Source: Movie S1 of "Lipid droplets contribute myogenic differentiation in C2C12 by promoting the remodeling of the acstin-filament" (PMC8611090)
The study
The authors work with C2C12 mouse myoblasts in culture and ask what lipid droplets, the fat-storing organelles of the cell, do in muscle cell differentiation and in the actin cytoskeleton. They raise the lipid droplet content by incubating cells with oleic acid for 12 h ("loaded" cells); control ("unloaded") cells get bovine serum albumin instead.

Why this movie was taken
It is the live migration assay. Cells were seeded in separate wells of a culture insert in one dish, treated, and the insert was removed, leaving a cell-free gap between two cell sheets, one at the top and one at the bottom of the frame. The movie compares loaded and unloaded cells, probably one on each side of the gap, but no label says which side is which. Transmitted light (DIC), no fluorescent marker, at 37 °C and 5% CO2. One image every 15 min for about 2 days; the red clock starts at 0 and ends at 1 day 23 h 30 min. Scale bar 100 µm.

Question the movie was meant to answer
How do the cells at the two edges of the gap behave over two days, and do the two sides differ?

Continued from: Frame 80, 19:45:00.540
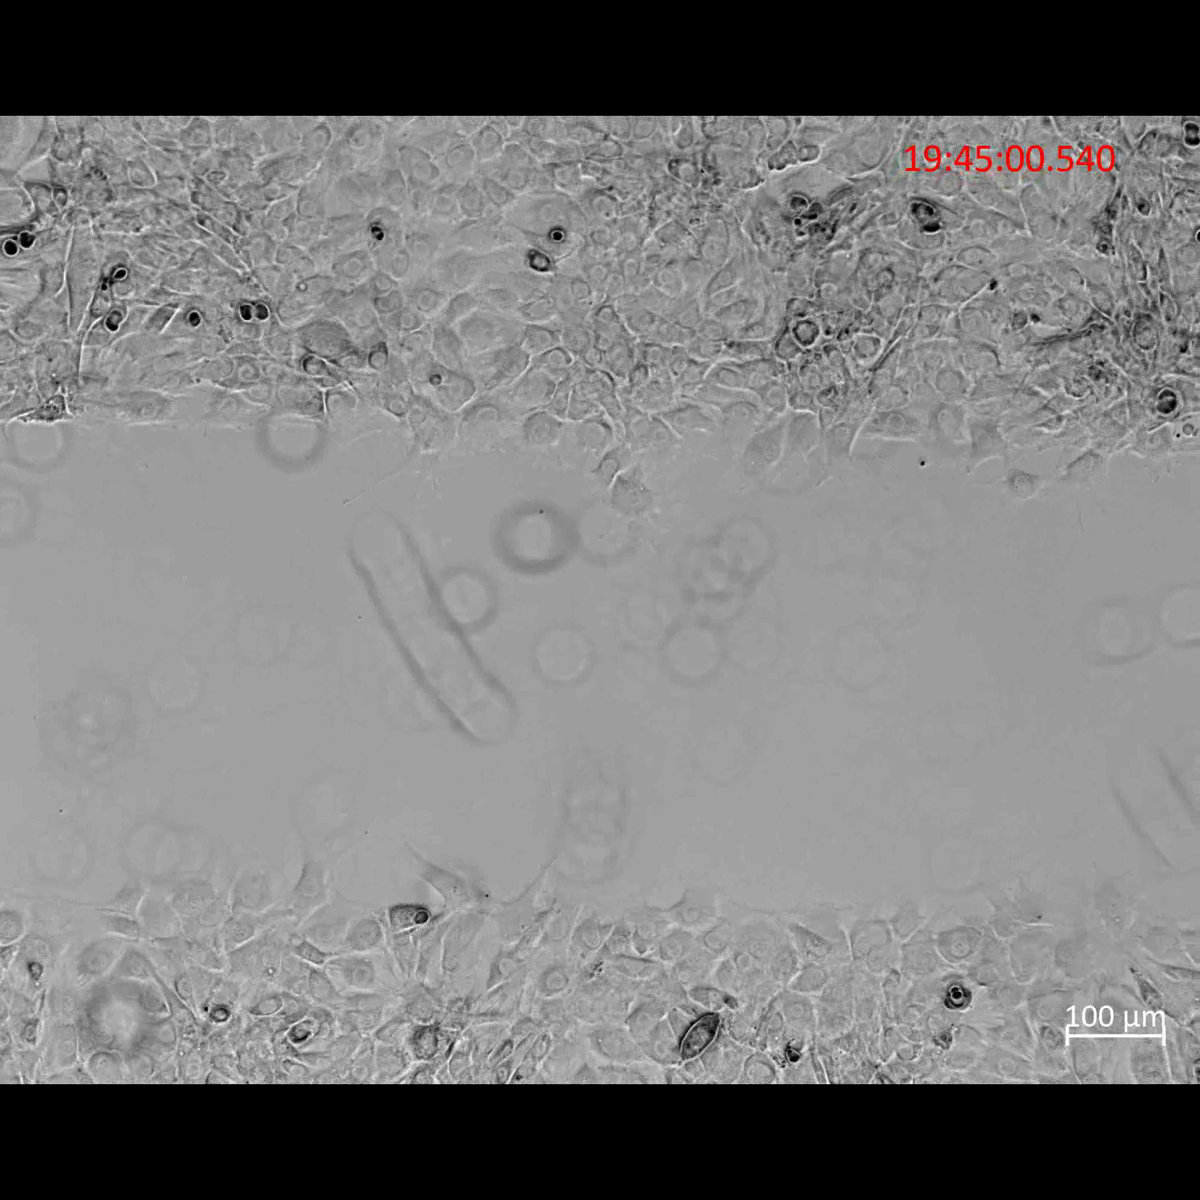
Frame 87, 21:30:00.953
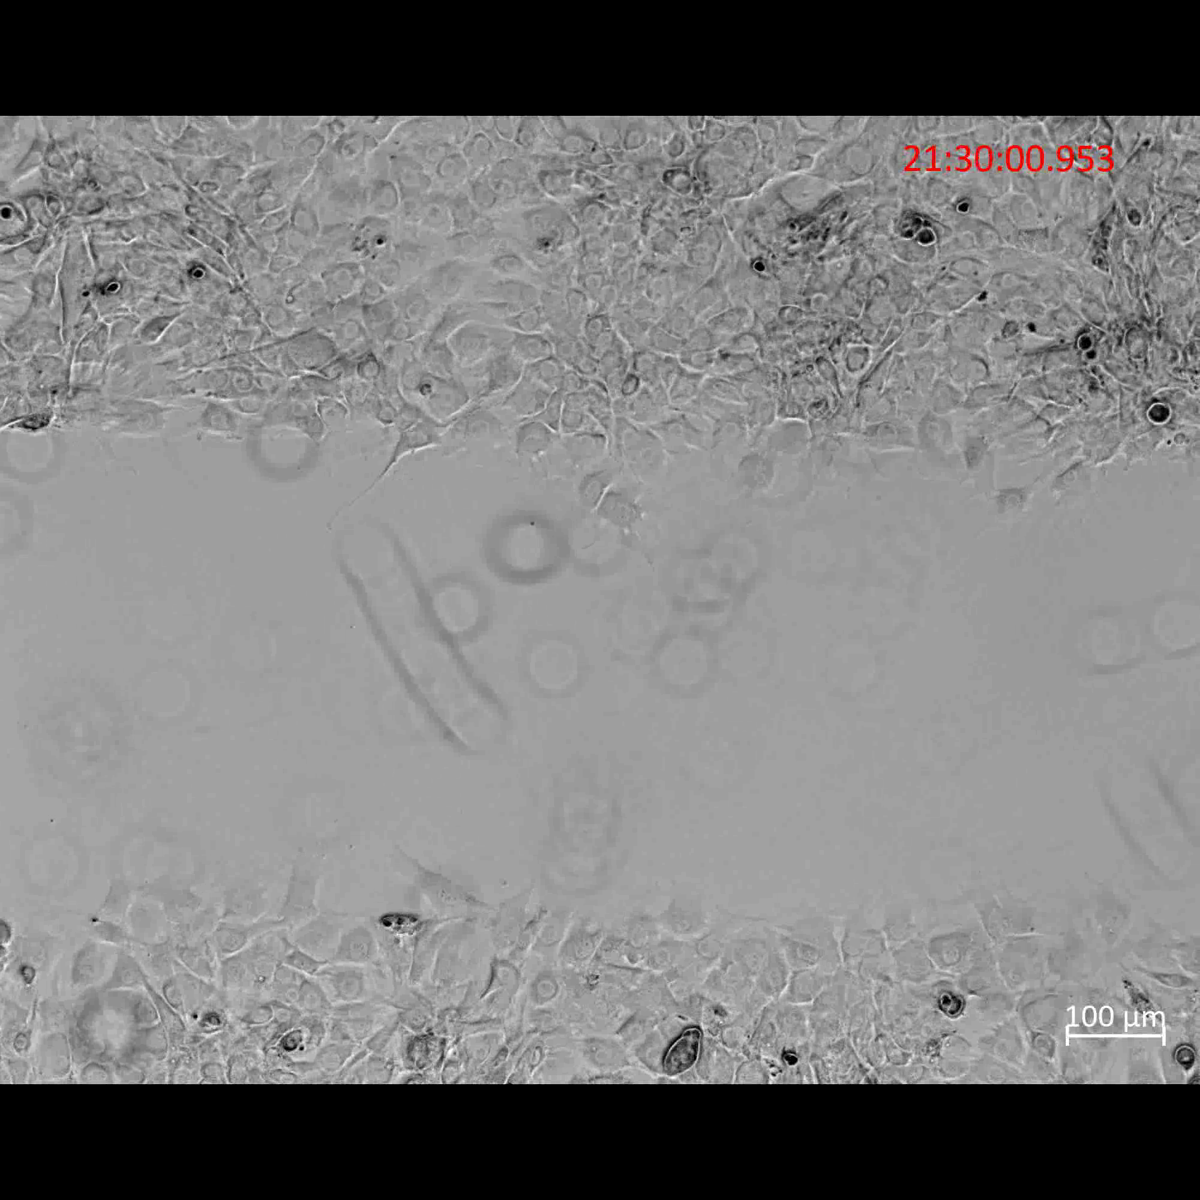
The upper-edge myoblasts keep mixing slow advance with long probing. Left of the middle of that edge, the cell with the 90 µm process draws in its broad, spiked front and narrows until, by 21:30, its body tapers straight into that one process, now slightly over 100 µm long. The tip moves out only about 15 to 20 µm, so the main change is in the body: tension along an adherent shaft and loss of the other protrusions would both give this taut shape. Established upper leaders gain only about 10 µm beyond the drift, one with thin spikes at its front. Lower-edge bodies stay nearly in place, and one slender process there draws back, so the upper edge is slightly more active.

Division continues behind the upper front: one cell rounded at 20:30 is a pair at 21:00 and has lost its compact outline by 21:15, fitting quick re-adhesion of daughters. The pair seen at 19:45 also flattened quickly. A nearby round cell persists throughout, and dark beads gather beside it, so arrest or death is possible.

The granular lower-edge cell shrinks into a small, beaded remnant, making the dying-cell reading likelier again.

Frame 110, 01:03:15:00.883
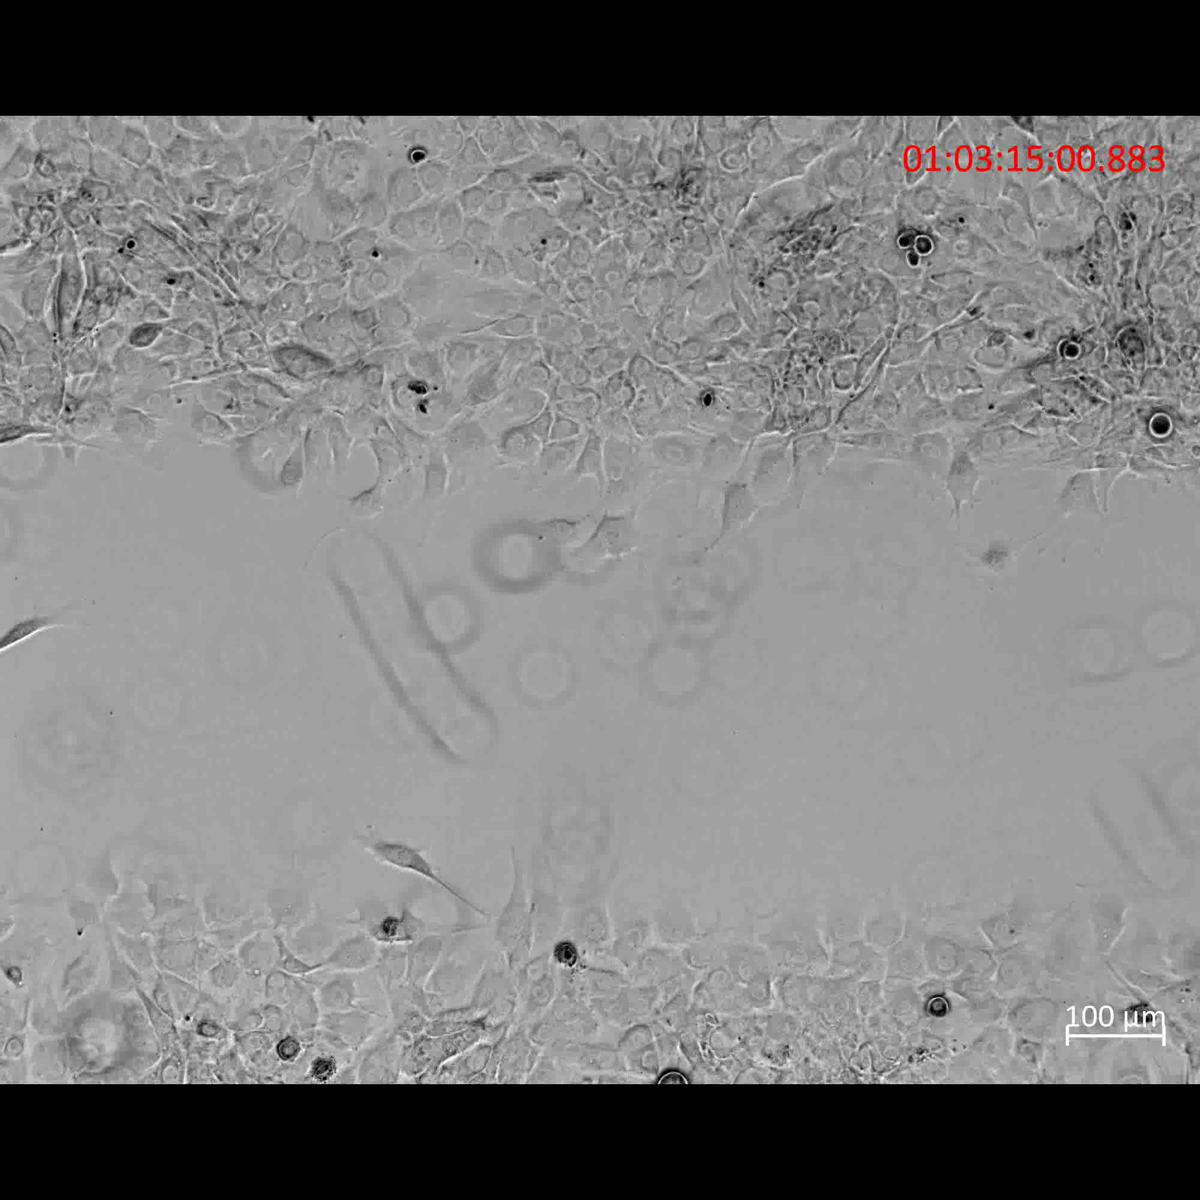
The myoblasts have moved from probing to single-cell migration, and some upper-edge leaders divide and then migrate on. The upper-edge cell with the 100 µm process withdraws it and becomes compact by 21:45, leaving a mark on the substrate where the tip had been. A cleft appears and two bodies are present by 22:15, probably daughters, which stay compact until about 24 h. By 24:30 one is a spindle extending along nearly the same slanted line, perhaps guided by a retraction fibre, and by 27:15 its body lies some 50 µm further into the gap than the original cell's. Neighbours follow, so the left part of this edge, straight until now, becomes ragged. The rightmost leader moves ahead, then turns small and compact: mitosis or weakened adhesion.

At the lower edge, one flat cell stays put until about 25:30, then narrows and pulls roughly 50 µm outward, trailing a long tail, as if its rear adhesions release late. The rest of that front creeps forward by less than 10 µm, about as much as the upper front on average, but the upper edge recruits more leaders. A spindle cell entering mid-gap from outside the field has unknown origin.

Behind the upper front, a cell rounded at 23:30 is a pair by 24:15. In the lower sheet a dark round body appears at 22:30 and never spreads, so it is probably dead.

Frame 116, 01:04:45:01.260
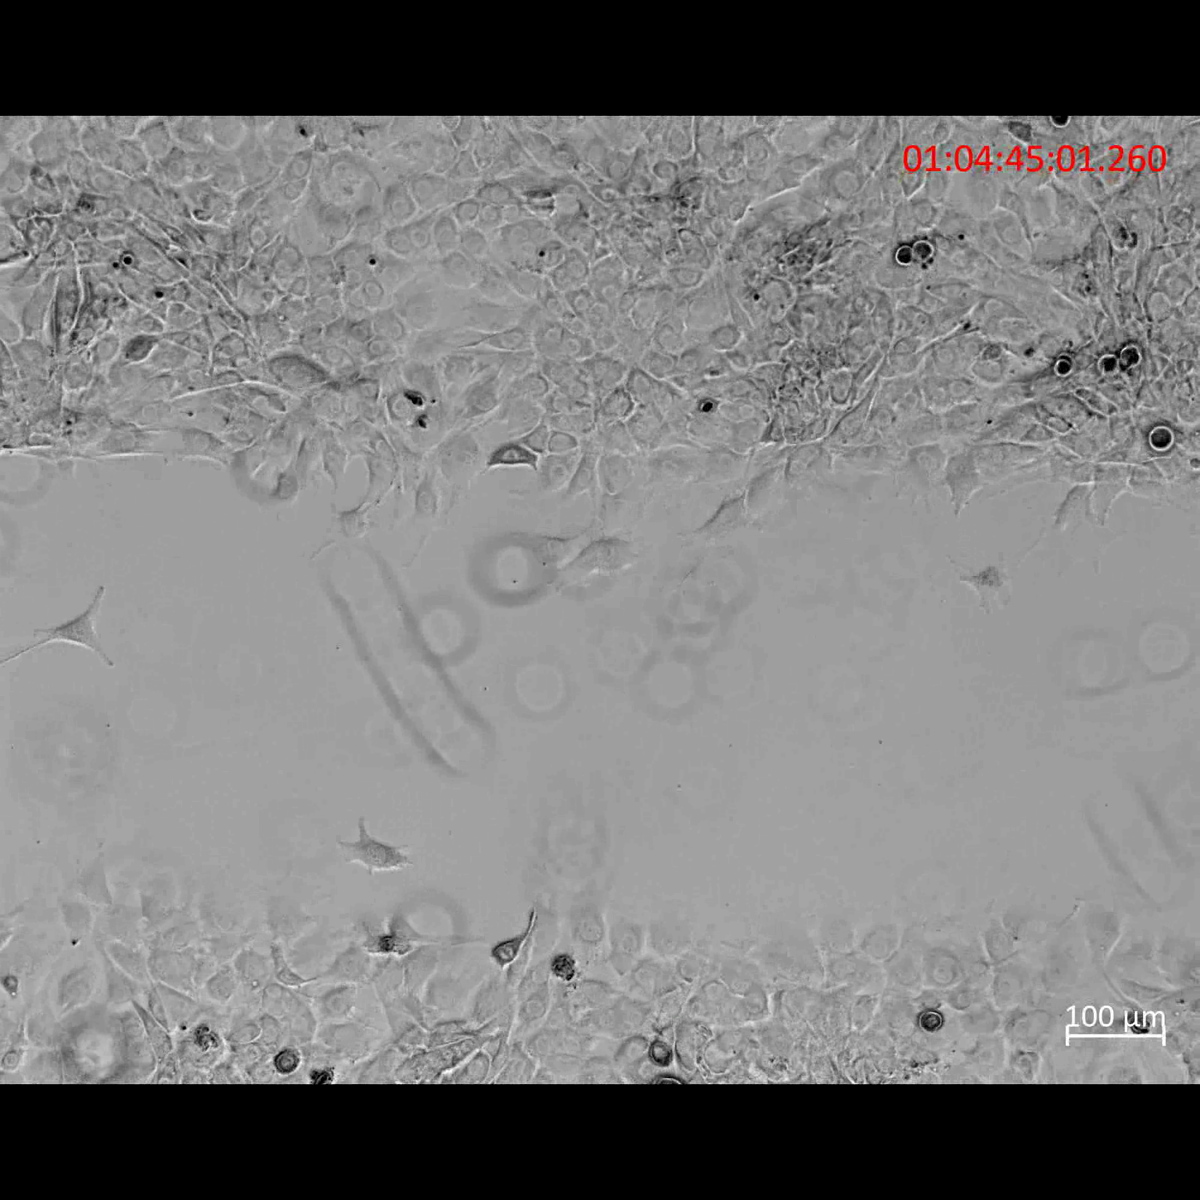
Some myoblasts have now broken away from the sheets and steer alone, while the fronts themselves hardly move. The lower-edge cell that pulled outward retracts its long tail by 27:30, turns compact, then sprouts several short processes. Its body gains about 25 µm beyond the drift, fitting rear release followed by renewed actin protrusion without a settled direction. The mid-gap spindle cell travels roughly 60 µm along the gap and splits its front into two arms, perhaps competing protrusions.

The rightmost upper leader re-spreads with short ragged processes, and no daughters appear, so temporary loss of adhesion now fits better than mitosis. The slanted upper leader shortens its front process, and other upper leaders gain at most about 10 µm.

An extended lower-edge cell contracts within about 45 min into a dense, compact body; an upper-edge cell does so by 28:45. Either could be preparing to divide or losing adhesion. Deep in the upper sheet, a round body becomes two by 28:45, probably a division, though fragmentation is possible. Neither side clearly gains.

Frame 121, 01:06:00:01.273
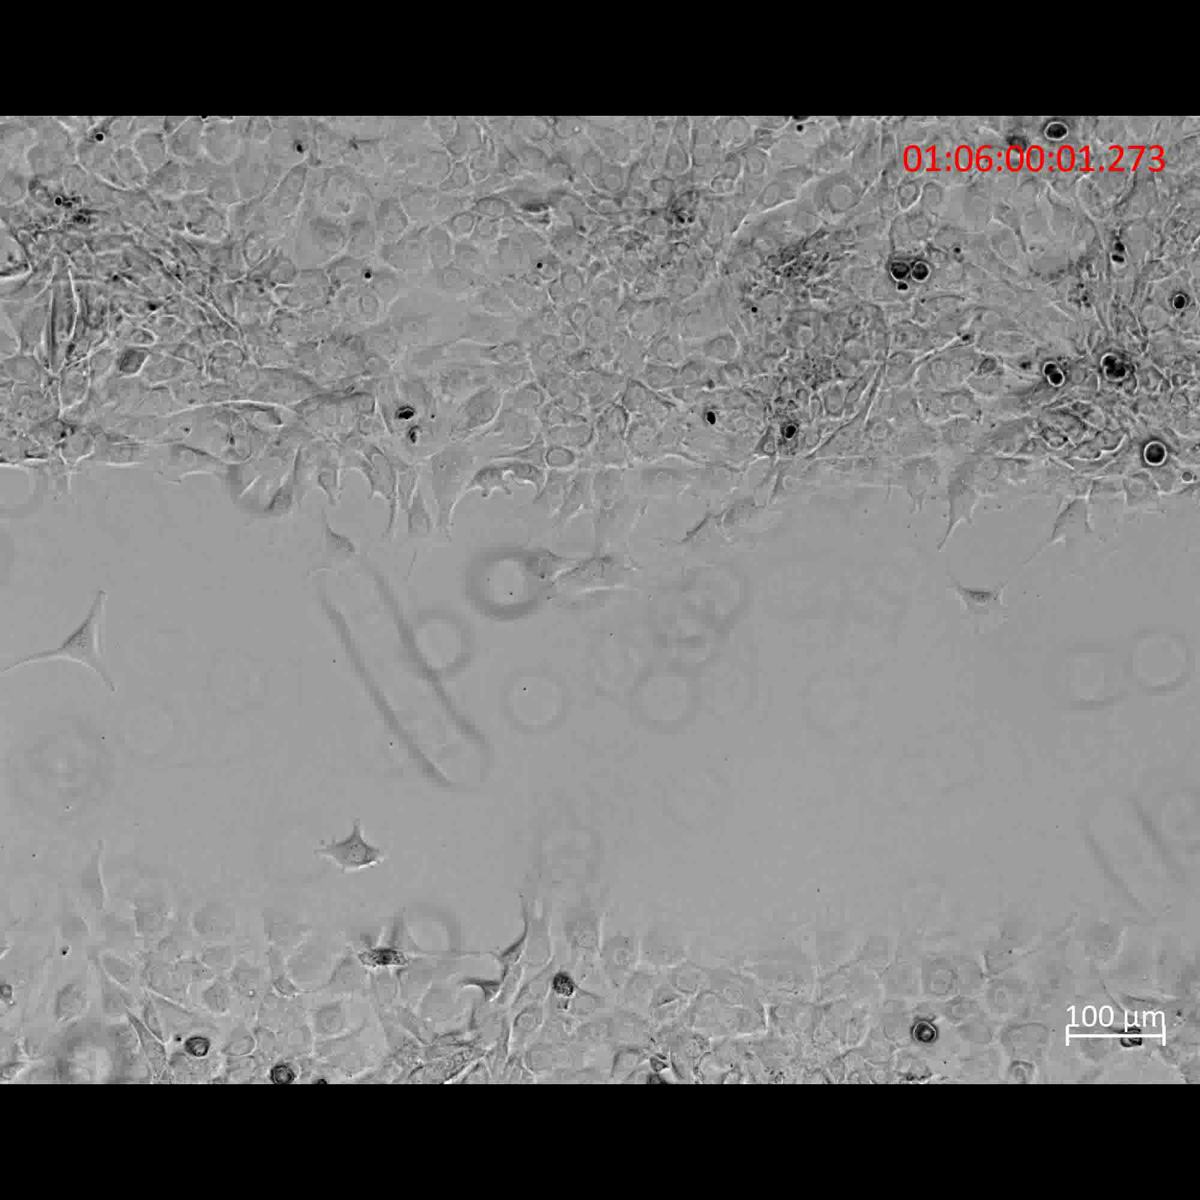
The myoblasts at both edges are dividing, re-spreading and re-polarising, with little net gain into the gap. Both cells that had become dense and compact were in mitosis. The lower-edge one is two bodies by 29:15, and by 29:30 these become angular and separate; one lies along the old process toward the gap, so the daughters seem to regain adhesion quickly. The upper-edge one never fully rounds: it stretches into a dark arch that a narrow cleft divides into two equal halves at 29:15, and by 30:00 each half is flattening and putting out its own short feet. Firm attachments at both ends of the mother probably kept it elongated while it divided.

The rightmost upper leader now has a broad, thin fan facing the gap and a dense, concave rear. This fits an actin-driven lamellipodium with contraction behind, yet its body gains only about 5 µm beyond the drift. A neighbour lengthens its process by roughly 20 µm. The detached lower cell moves about 20 µm, and the mid-gap cell keeps both arms.

The paired dark bodies deep in the upper sheet stay rounded and gain a small fragment, so I now favour death over division. Neither side clearly leads.

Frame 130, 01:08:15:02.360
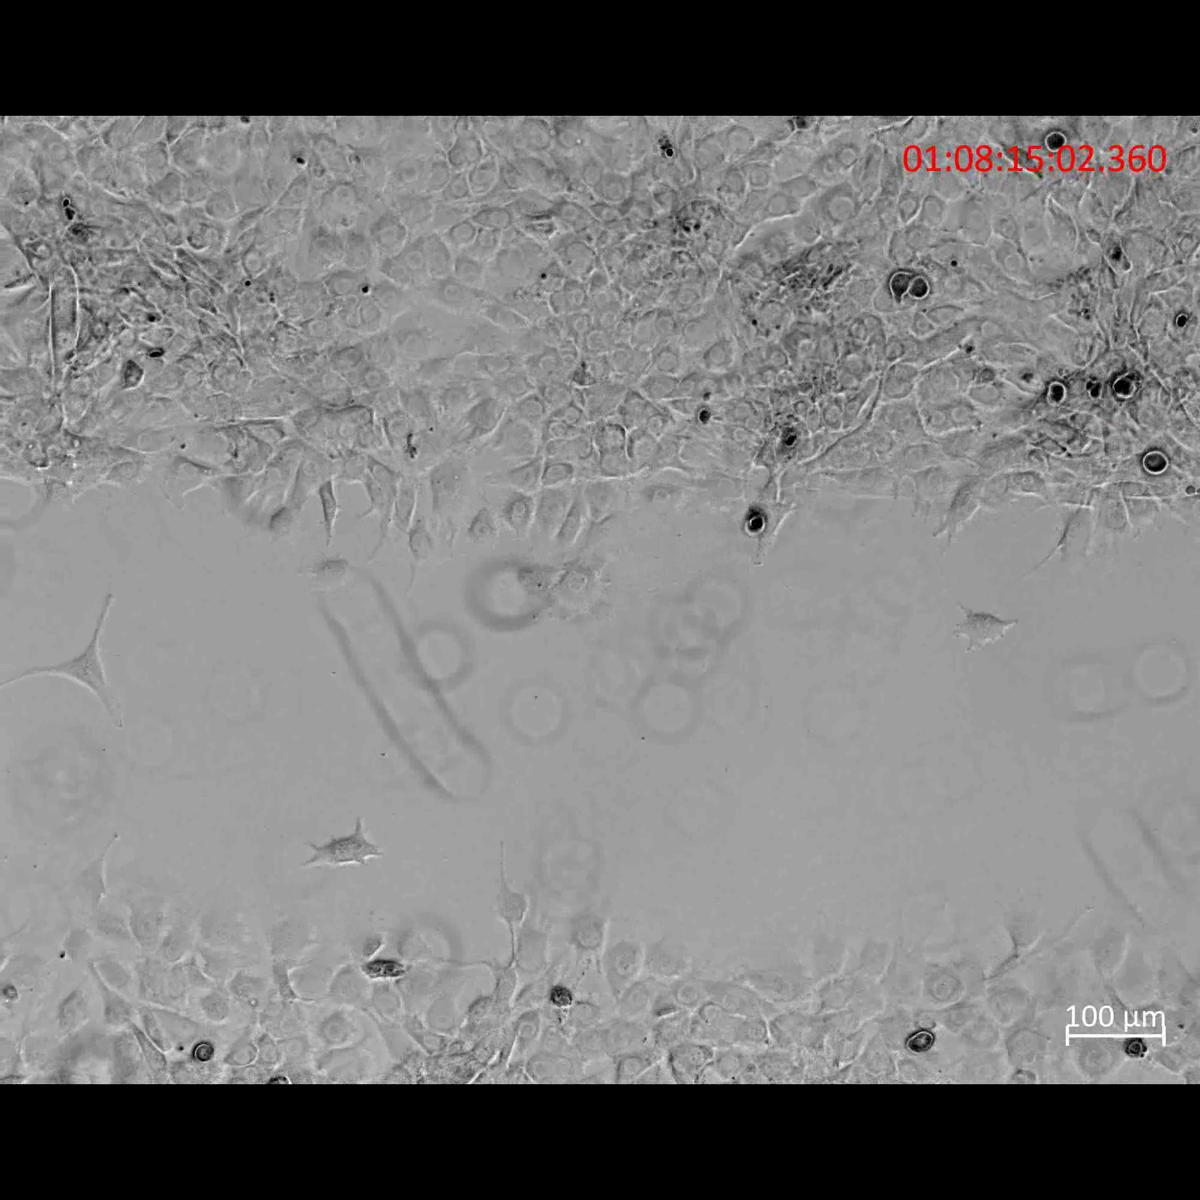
The myoblasts now advance mainly as individuals, and the lower edge contributes one of the clearest moves. The mitotic daughter that lay along the old process draws into a teardrop-shaped body and travels roughly 50 µm outward, with a thin process ahead and a tail behind. This probably reflects firm front adhesion and contraction. A lower cell farther right sends out a long, thin new probe.

The rightmost upper leader rounds up its shape, turns its fan and re-spreads with several spikes, gaining about 15 to 20 µm beyond the drift, so protrusion now carries its body along. The slanted leader, now free of the margin, shortens into a compact oval. The two halves of the arched upper cell draw apart and by 31:30 are separate cells, each with its own nucleus and a blunt front toward the gap, which confirms that division. Another upper-edge cell stretches into the gap, then rounds abruptly by 31:30. It stays round without clear daughters, so mitosis or death remains possible.

The deep paired bodies remain round, and a nearby dark cluster gains fragments, supporting death. Neither sheet leads, and the gap stays wide.

